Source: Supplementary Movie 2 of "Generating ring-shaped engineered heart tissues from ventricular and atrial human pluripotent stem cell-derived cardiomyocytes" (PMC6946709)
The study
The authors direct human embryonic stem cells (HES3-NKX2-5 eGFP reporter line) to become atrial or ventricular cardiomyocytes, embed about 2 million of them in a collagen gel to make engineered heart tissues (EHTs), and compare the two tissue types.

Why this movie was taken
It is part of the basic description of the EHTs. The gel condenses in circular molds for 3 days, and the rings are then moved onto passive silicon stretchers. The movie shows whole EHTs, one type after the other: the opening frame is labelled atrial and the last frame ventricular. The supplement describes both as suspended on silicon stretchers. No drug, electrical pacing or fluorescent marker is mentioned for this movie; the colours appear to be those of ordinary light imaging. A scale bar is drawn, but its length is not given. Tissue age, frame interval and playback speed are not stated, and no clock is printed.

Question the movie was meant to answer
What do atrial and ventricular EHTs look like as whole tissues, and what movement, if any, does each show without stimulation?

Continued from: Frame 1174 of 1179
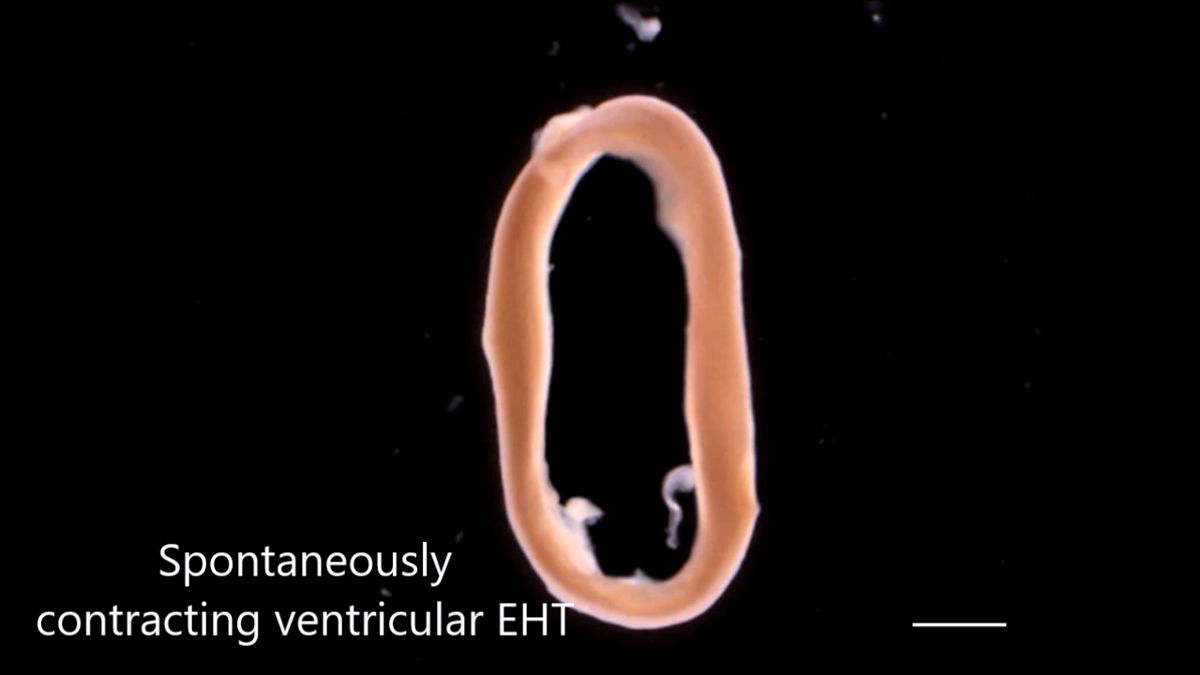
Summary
Cardiomyocytes in all four rings have compacted collagen into closed muscle bands, and all four beat repeatedly with no stimulation mentioned. In cardiac muscle generally, self-depolarisation spreads through gap junctions, calcium activates sarcomeres, and elastic matrix and supports restore length. No clock is printed, so times are frames.

On posts, the atrial ring beat nine times about 32 frames apart (1–298). Its posts stayed still while its arms moved by about 1% of the ring's width, one arm about four frames after the other. The ventricular ring on posts beat thirteen times about 23 frames apart, drawing its ends together by about 1% and leaning the posts inward, with both arms moving together (301–592).

Two further rings appear without posts. The atrial one beat nine times, 30 to 37 frames apart; each beat shortened it by about 1% and passed round the loop in sequence (595–883). The ventricular one beat seven times, at 40 and later about 45 frames (889–1174): its ends drew together by up to about 7% while its arms bowed outward. All rings rested between beats and returned to their resting shape.

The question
The movie answers it. Appearance: both types form continuous bands, but the atrial examples are thicker and more ragged (1, 883), the ventricular ones slimmer and smoother (448, 1096). Movement: both types contract rhythmically on posts (1–298, 301–592) and off them (595–883, 889–1174). The atrial excursions are smaller and more sequential in these examples. With one ring per type and condition, unknown playback speed, and images that are repeated in the last clip, neither rate nor force can be compared between types.

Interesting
1. Off the posts, the ventricular ring rounds more than it shrinks: its perimeter falls only about 2% at peak (1051–1060, 1144). Force or stiffness may differ across the band's thickness. The shape change is clear, the cause a guess. Strain mapping with sarcomere staining across the wall would test it.

2. The free ventricular ring travels about 6% of its length toward its tagged end, in steps at each beat and hardly at all between beats, while debris stays fixed (901–1174). Asymmetric beating probably propels it; the stepwise motion argues against steady flow. Blocking contraction with blebbistatin should stop it.

3. In the mounted atrial ring one arm always leads the other by about an eighth of the cycle (1–298), whereas the mounted ventricular arms move together. Slower conduction or an off-centre pacemaker could explain this. The lag is clear, its cause uncertain; a final onset (295–298) also seems to come early. Voltage mapping together with motion tracking would show the path and any premature beat.

4. Both free rings stay elongated without posts (595, 889). Stretching probably set matrix and cell alignment. Compare never-stretched rings, or remove cells or block actomyosin to see whether the shape persists.

